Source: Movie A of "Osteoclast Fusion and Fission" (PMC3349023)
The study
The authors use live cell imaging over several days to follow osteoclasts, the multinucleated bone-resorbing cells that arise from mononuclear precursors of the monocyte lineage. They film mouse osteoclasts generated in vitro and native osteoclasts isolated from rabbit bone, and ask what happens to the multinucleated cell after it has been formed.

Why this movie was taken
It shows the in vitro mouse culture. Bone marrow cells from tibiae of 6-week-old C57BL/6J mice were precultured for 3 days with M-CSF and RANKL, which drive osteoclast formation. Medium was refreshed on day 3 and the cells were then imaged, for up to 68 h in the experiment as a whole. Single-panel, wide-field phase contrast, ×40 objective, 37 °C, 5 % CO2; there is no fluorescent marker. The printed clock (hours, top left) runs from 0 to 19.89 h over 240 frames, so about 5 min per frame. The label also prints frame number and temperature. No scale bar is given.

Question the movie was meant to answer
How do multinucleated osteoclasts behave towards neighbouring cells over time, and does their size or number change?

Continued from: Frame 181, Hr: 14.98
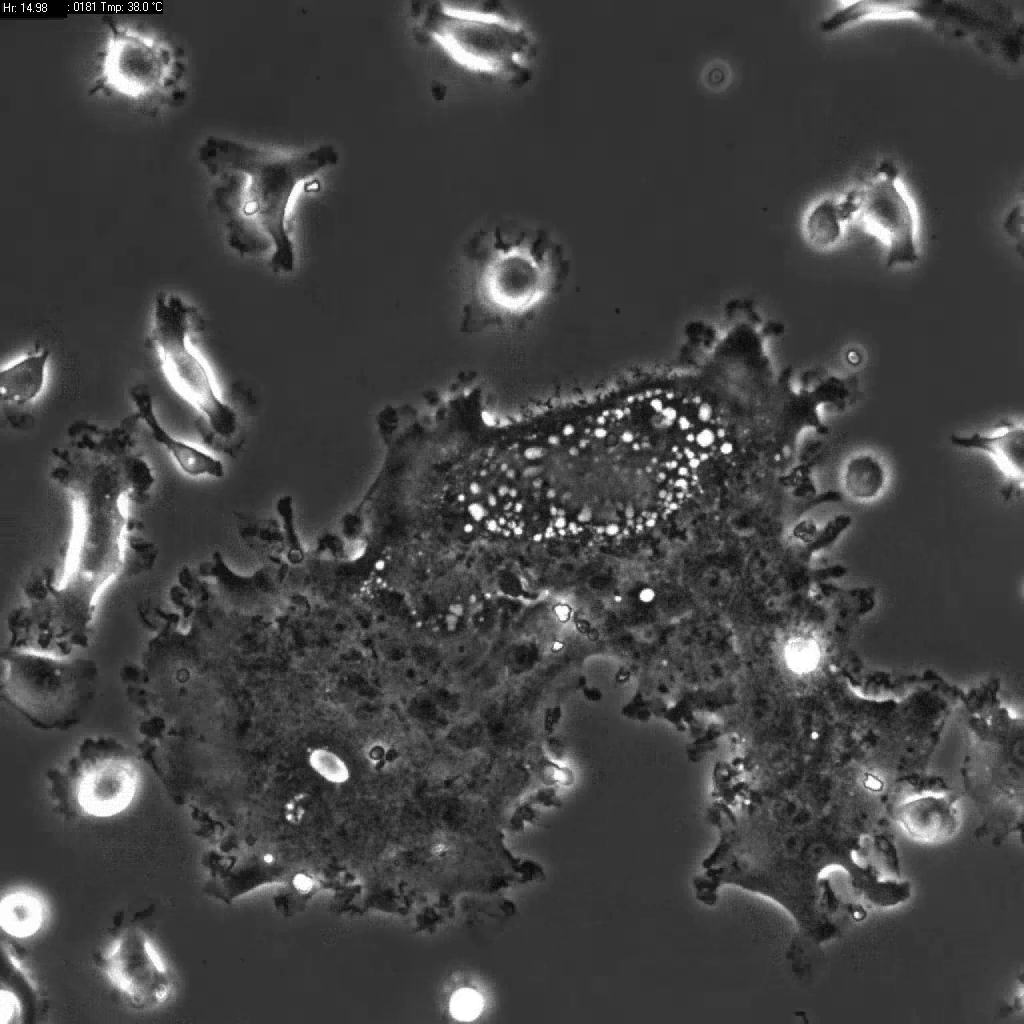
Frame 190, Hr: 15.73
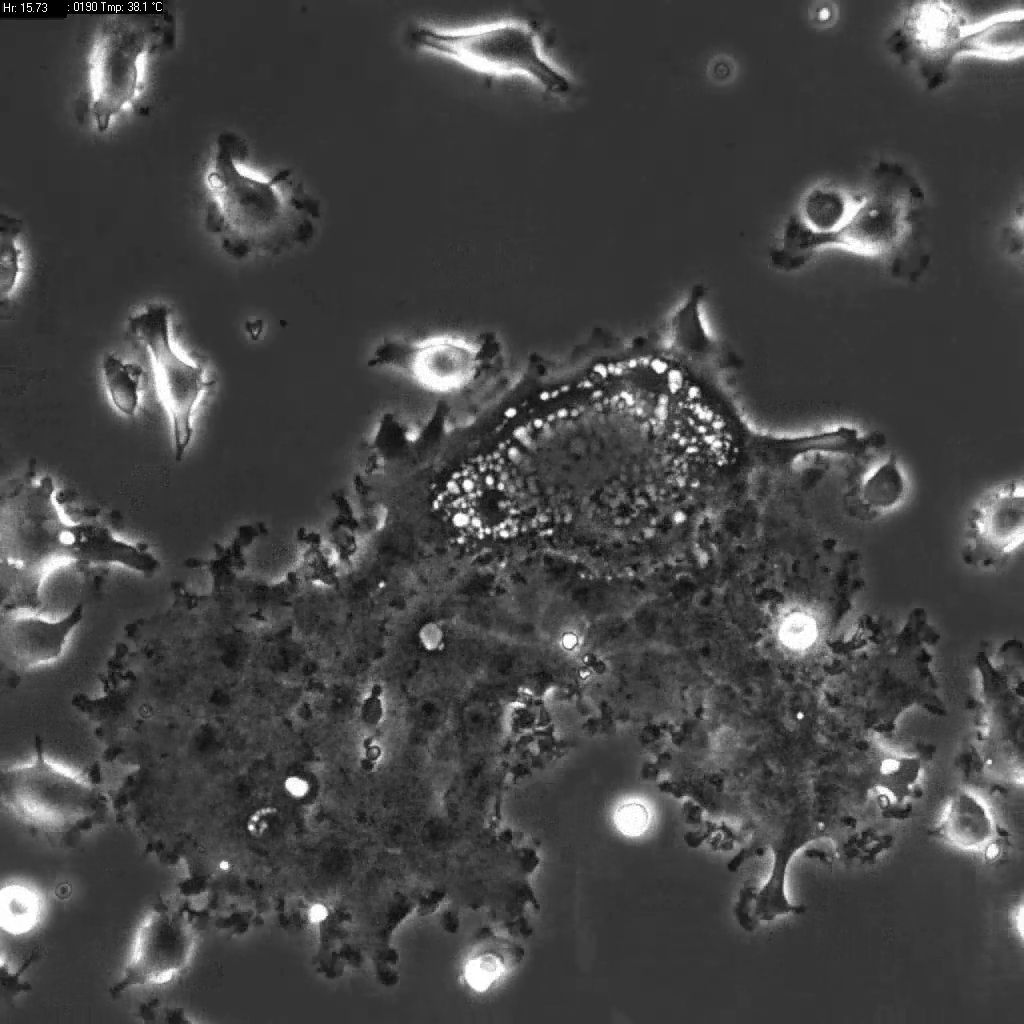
The osteoclast's vacuole-filled upper domain becomes more tightly packed, while the right-hand arm merges more fully into its main sheet. Vesicles thicken from a ring into several rows, and smaller ones fill part of the clearer centre, where fine dark specks, smaller than nuclei, appear. Continued macropinocytosis could supply the vesicles, but macropinosomes usually mature within tens of minutes, so persistence of this ring favours swollen endolysosomes, perhaps loaded by earlier uptake.

A dark band with a bright crescent forms below the domain at about 15.5 h and fades within some 15 min, a brief return of the earlier moving bands. Another smooth band borders the domain's upper right, and late in the interval that corner draws back to a concave edge with a spike and a thin arm, probably local actomyosin tension between remaining adhesions.

On the right, the arm broadens and shares cytoplasm with the sheet without visible boundary, while its leg shrinks to a short stalk; this strengthens fusion. The bridge to the further neighbour is lost by about 15.5 h, so that contact was transient. The upper cell returns to the margin, and the left neighbour reaches toward it; neither has merged.

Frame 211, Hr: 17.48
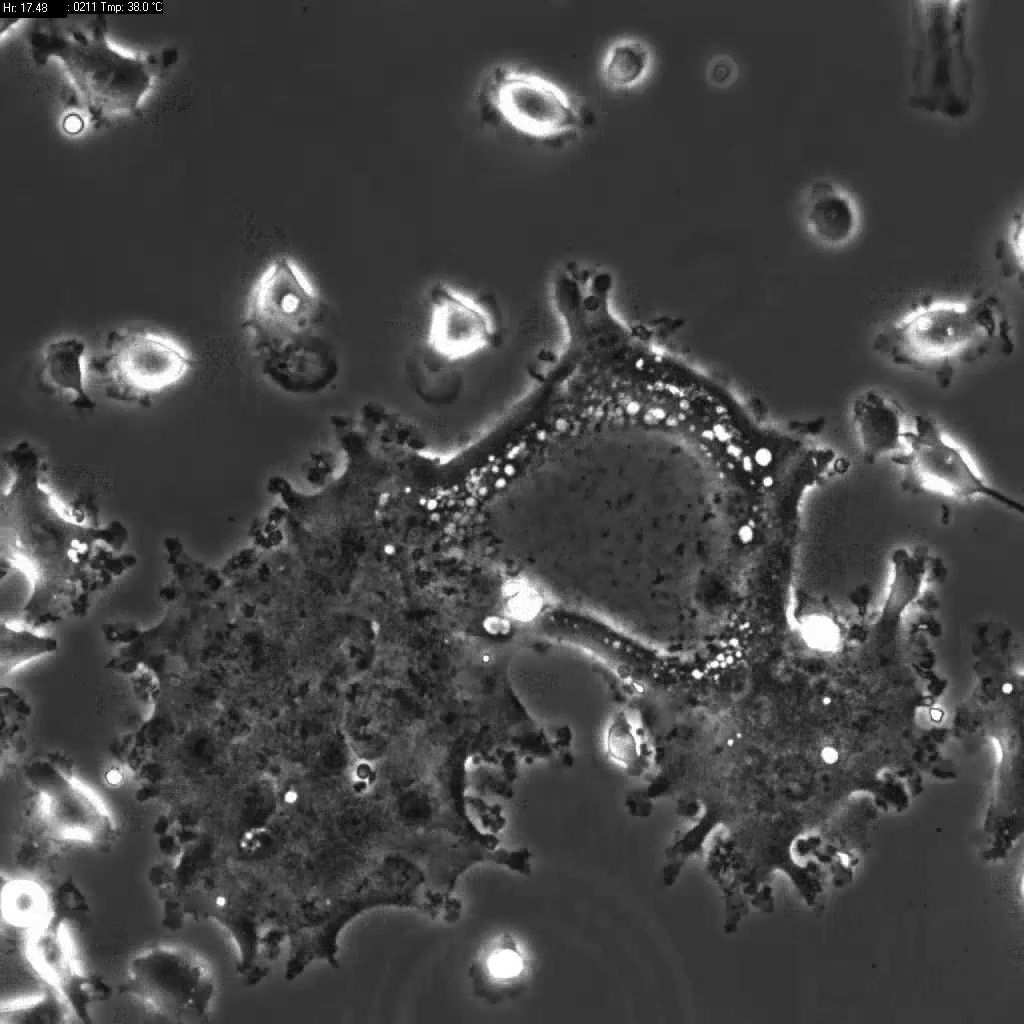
The osteoclast thins at its centre and gathers its cytoplasm into a vacuole-studded frame joining a large left body to a smaller right one. At about 15.9 h a second, dark-rimmed pocket opens just below and to the right of the vesicle domain; its rim sweeps outward and the two merge by 16.3 h into one wide, clear domain, while the upper right margin retracts into a smooth arc. The domain stays slightly lighter than bare substrate and carries persistent dark specks, suggesting a very thin sheet with podosomes or other adhesions rather than a hole. The specks are too small for nuclei.

The notch between the bodies draws into a smooth bay by 16.23 h and widens from about 16.6 h under a thick, curved lower band, and a second bay narrows the right-hand neck. Opposed ruffling ends and contractile actin probably stretch the middle, which could precede fission, but the link remains whole. Many vesicles persist, displaced into the frame, which further favours endolysosomes. Round, bright cells come and go along the edges without visible fusion, while the body that settled on the right near 13.7 h stays put.

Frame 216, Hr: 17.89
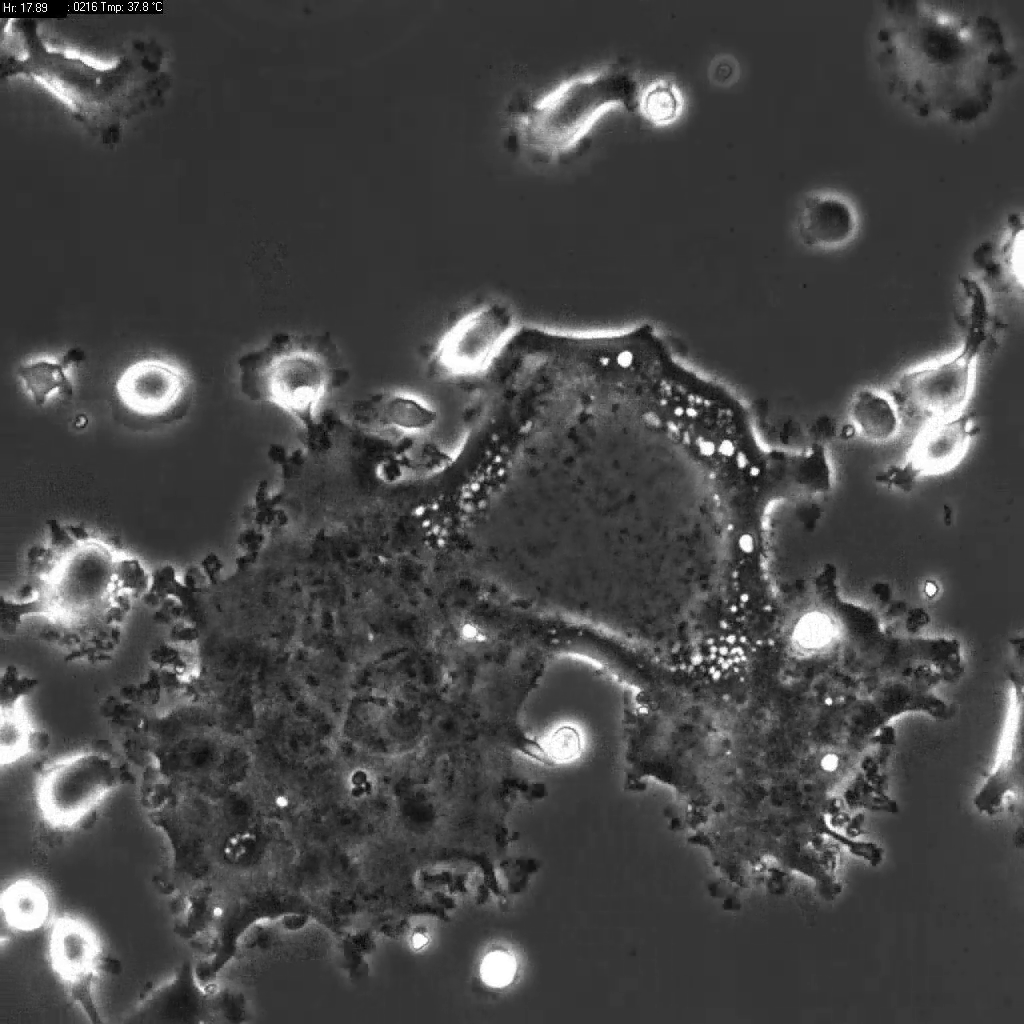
The osteoclast reshapes its upper rim while the link between its two bodies stays whole, so the stretching I noted has not progressed to fission. The ruffled stub at its top is absorbed, and by 17.64 h the adjoining margin bulges into a dome edged by a dark band. By 17.89 h the dome has pulled flat between two corners, probably as adhesions and contractile actin take over from protrusion. Greyish, thinner cytoplasm now fills the top, and the vesicles persist in separate groups to either side, apparently displaced rather than consumed.

On the left, the vesicle-bearing neighbour docks by about 17.7 h. The osteoclast's edge beneath it snaps into a smooth bay, then ruffles refill it within minutes, while the neighbour rounds up unmerged. The bright body beside the clear domain probably crosses the sheet and leaves into the upper bay as a small, spreading cell, another likely rider. The cell in the notch switches to the left body, still distinct.

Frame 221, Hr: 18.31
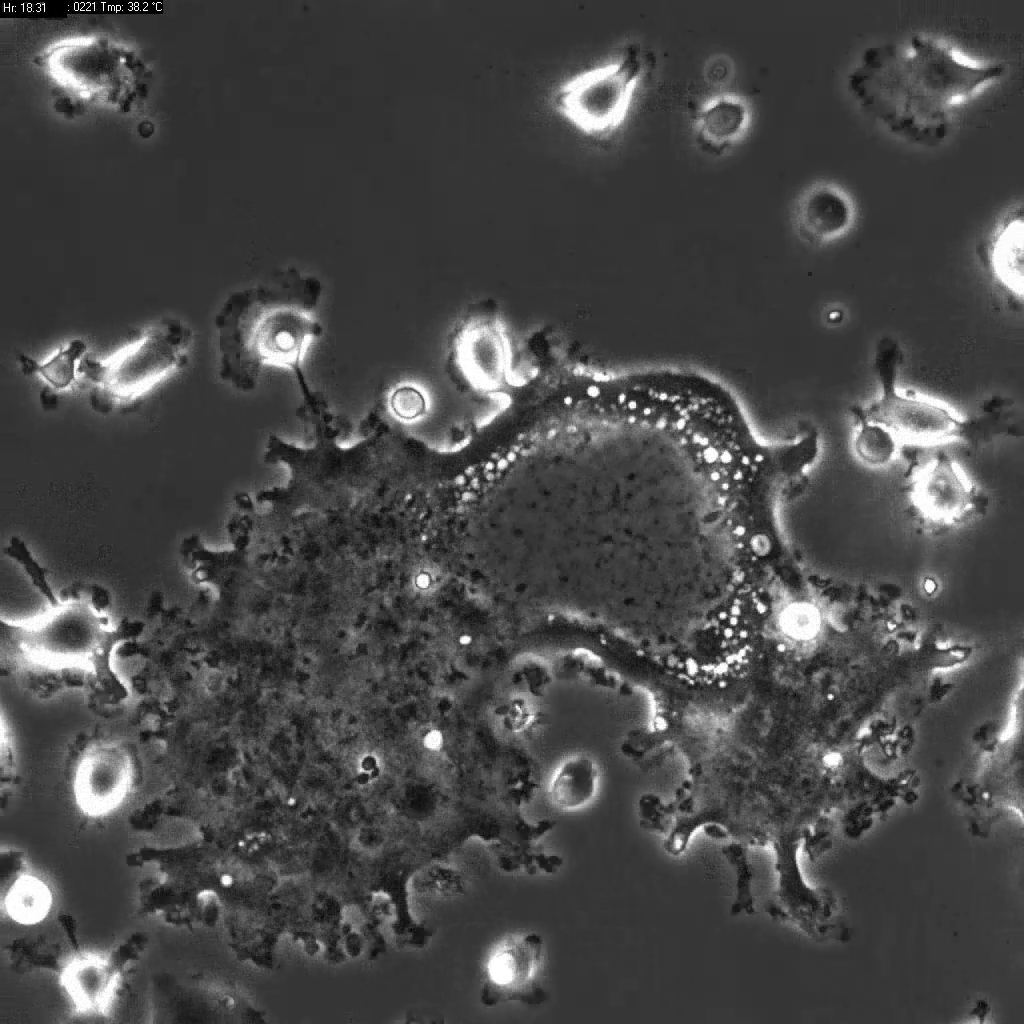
The osteoclast keeps its two bodies joined and relaxes the upper rim of its clear domain, while vesicle-rich cytoplasm flows back over the top. The rim's taut, cornered edge rounds into a dome by 18.31 h, with ruffles beside the docked upper cell. The separated vesicle groups now meet in one arc, probably displaced as the rim thickens, which again suits persistent endolysosomes. The speckled thin domain itself barely changes, and ruffles refill the notch below it, so there is no progress toward fission.

The upper-left neighbour ruffles away, drawing its link into a thread and pulling the osteoclast's edge into a peak between concave arcs. This tether bears tension; shared cytoplasm is unproven. The vesicle-bearing neighbour puts a foot near the left margin, and the notch cell lets go; neither has fused.

A small bright body from outside the lower margin moves deep over the left body within about 25 min, probably carried by inward surface flow or a macropinocytic or phagocytic vacuole. The inclusion that swelled and collapsed repeatedly has dwindled to a tiny bright dot, so its contents have probably been lost or digested, whereas the separate granular body beside it stays intact.

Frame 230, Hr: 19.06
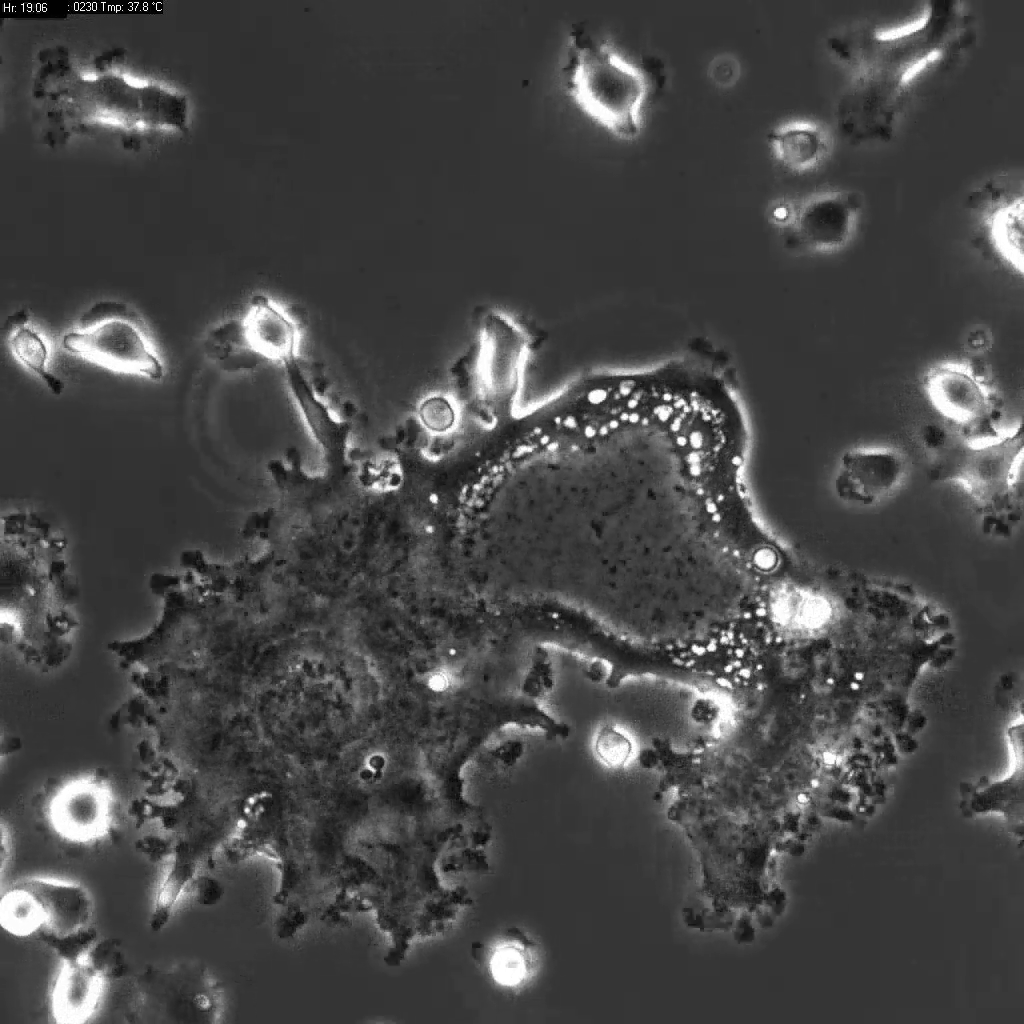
The osteoclast stays joined as one cell while its right shoulder spreads and retracts and a ring expands in its left body. By 18.56 h a dark, thick-edged sheet bridges the bay beside the clear domain. It then draws back to a smooth, concave edge, while ruffles keep widening the right body, so local protrusion probably gives way to contractile tension. The lower band lengthens without breaking, so fission remains unproven.

A dark, granular ring emerges as a small circle in the left body by about 18.8 h, widens outward to 18.97 h, then blurs by 19.06 h. It resembles the earlier discs, and its quick, outward spread suits a circular ruffle or actin wave, though an expanding podosome ring is possible.

Several upper vesicles are now larger, perhaps through endolysosome merging. The granular body near the lower left margin persists unchanged.

The upper-left tether thickens into a stout stalk, which may precede fusion, though similar links have failed. The notch cell touches the right body and withdraws. A second bright body lies beside the long-resident one on the right at about 18.64 h and is gone by 18.72 h, so it was probably a passing cell; the resident then becomes elongated, perhaps changing shape.

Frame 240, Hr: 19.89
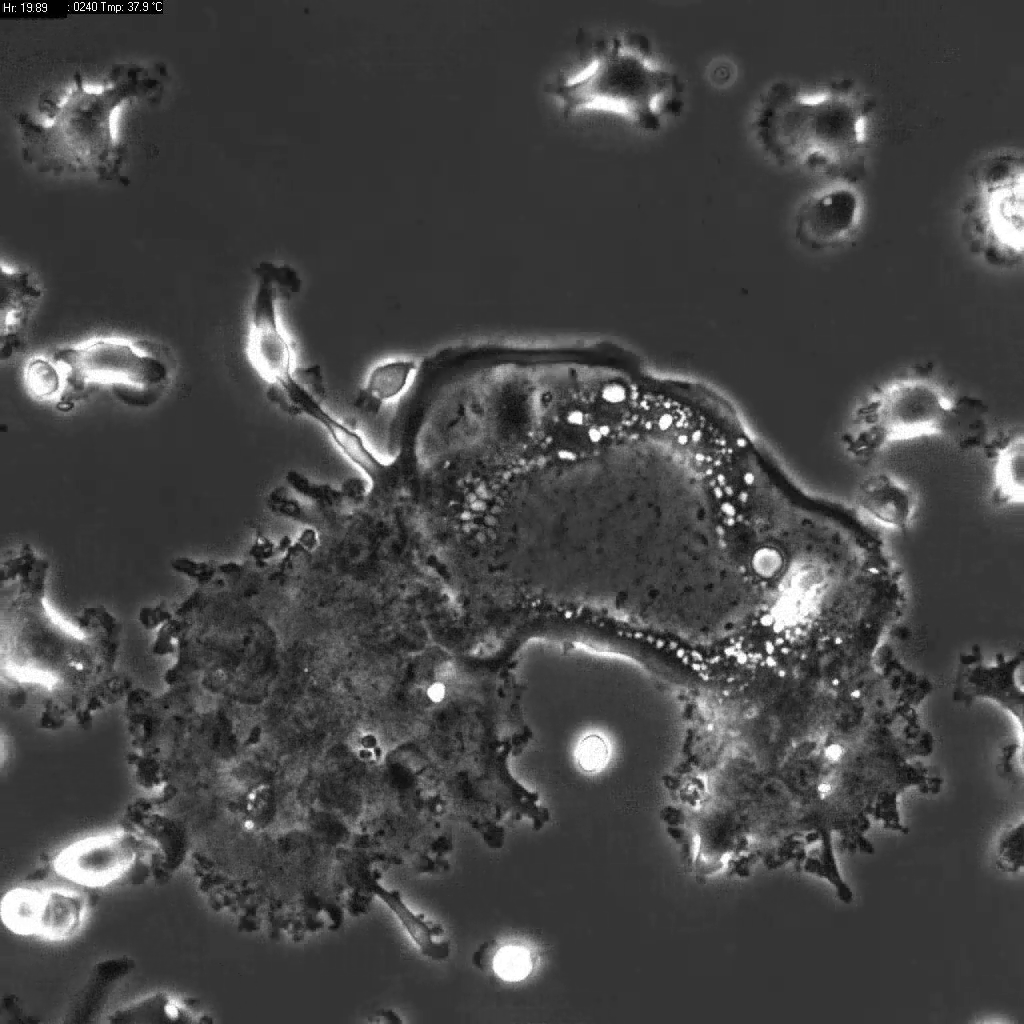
The osteoclast probably fuses with the upper cell at last, and its upper rim surges outward. That cell shortens and rounds on the margin, still distinct at 19.72 h. By 19.81 h, one 5-min frame later, its body is gone, with no departing cell in view, and a dark, rounded, nucleus-like patch lies near its former place inside a new, smooth-edged sheet. After some ten hours of docking and letting go, the final merger was abrupt. The added membrane may help the sheet expand, although the osteoclast could instead have spread over or under the cell.

The dark rim band also advances along the right shoulder, filling the bay with thin cytoplasm. This resembles the earlier travelling bands and fits a moving podosome or actomyosin belt. The vesicles around the clear domain loosen but persist, while the resident bright body turns streaky, perhaps spreading or breaking down. The left ring fades and leaves a cluster of small phase-bright vesicles by 19.14 h, again pointing to macropinocytosis.

The upper-left cell crawls outward and draws its stalk long and thin, so the stalk's thickening did not lead to visible fusion. Both bodies trail narrow processes.

The clip ends with the bodies still joined. The sheet covers about the same area as at 9.8 h, so later probable fusions changed its shape and content more than its footprint; complete fission remains unproven.

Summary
M-CSF and RANKL had committed these marrow precursors to the osteoclast path, on which, in other work, fusogens such as DC-STAMP let them merge. At 0 h the osteoclast complex was three bodies joined by thin arms. It re-spread as the culture warmed, contracted at about 1.8–2.1 h and consolidated into one sheet by 5.2 h. Ruffles on the sheet and its neighbours drove repeated contacts. Several neighbours then probably fused with it, mainly at 6.6–9.6 h, then by 12.5 h (left), from 13.3 h (right) and at 19.8 h (top). Others docked, pulled on the margin and left.

Dark-rimmed discs opened in the sheet repeatedly, at about 1.7, 4.9, 5.7, 12.8 and 18.8 h. Those near 5, 13 and 19 h left phase-bright vesicles, so they are probably circular ruffles feeding macropinocytosis, or podosome rings. The large one of 12.8 h gave rise to bands that travelled through the upper region. Vesicles accumulated there from 14.4 h, and the centre thinned abruptly as a second pocket opened at 15.9–16.3 h. Ruffling ends and tensed bays then stretched the cell into two bodies, still joined at 19.89 h by a vesicle-studded frame and thin sheet.

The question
The movie answers partly. Osteoclast behaviour towards neighbours is clear: contacts are frequent, reversible and selective, and some precede probable fusion by hours. Area roughly doubles by 1.4 h through spreading alone, reaches about 3.6 times its starting value by 7.66 h and is similar at 9.8, 11.6 and 19.9 h. The best evidence for growth by fusion is the row of nuclei that enters from the right-hand neighbour near 6.9 h and stays, then tail-last entry of the upper cell (7.4–8.1 h) and the right-hand entries (8.0–9.6 h). Without a cytoplasmic or nuclear label, continuity and total nuclear number remain unproven.

Osteoclast number is not settled. One dominant cell persists after consolidation. Arms that broke near 5.8 and 13.1 h could be fission or simple detachment, and both freed cells soon rejoined the sheet or its arm. The two-bodied cell at 19.89 h has not divided. In other work, osteoclasts do split and refuse in vivo (PMC7938889).

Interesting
Neighbours differ in time from contact to apparent merger, from about half an hour to an hour (8.0–9.6 h) to many hours (pale left cell; upper cell, about ten hours on and off). Other work finds that fusion partners are heterogeneous in DC-STAMP, CD47 and syncytin-1 (PMC4048669), so competence may vary between partners or with membrane site. The variation is clear, its cause here a guess. Mixing precursors carrying different cytoplasmic dyes, with a DC-STAMP reporter, would time true fusion.

The thin, speckled domain, its dark belt and its vesicle frame persist together from about 16.3 h (seen at 19.89 h). They may be a podosome-bounded zone that sorts endolysosomes, perhaps related to a sealing zone; osteoclasts on vitronectin-coated surfaces can form podosome belts and ruffled borders without bone (PMC2941467). I am moderately confident of the organisation, less of its identity. LifeAct, vinculin and LAMP1 imaging with a dextran pulse, on plastic and bone, would test this, and would separate ruffle from podosome ring in the earlier discs.

Round cells appear to ride over the osteoclast, most clearly at 13.0–13.7 h, when one crosses and leaves; another bright body settles at 13.73 h and is still there six hours later. Fusion from on top occurs but is rare in other time-lapse work, about 5 % of events (PMC6221100), so the upper surface may resist fusion, or riders may lack competence. Riding is fairly certain, the explanation not. Confocal z-stacks with membrane labels would show contact and any mixing.

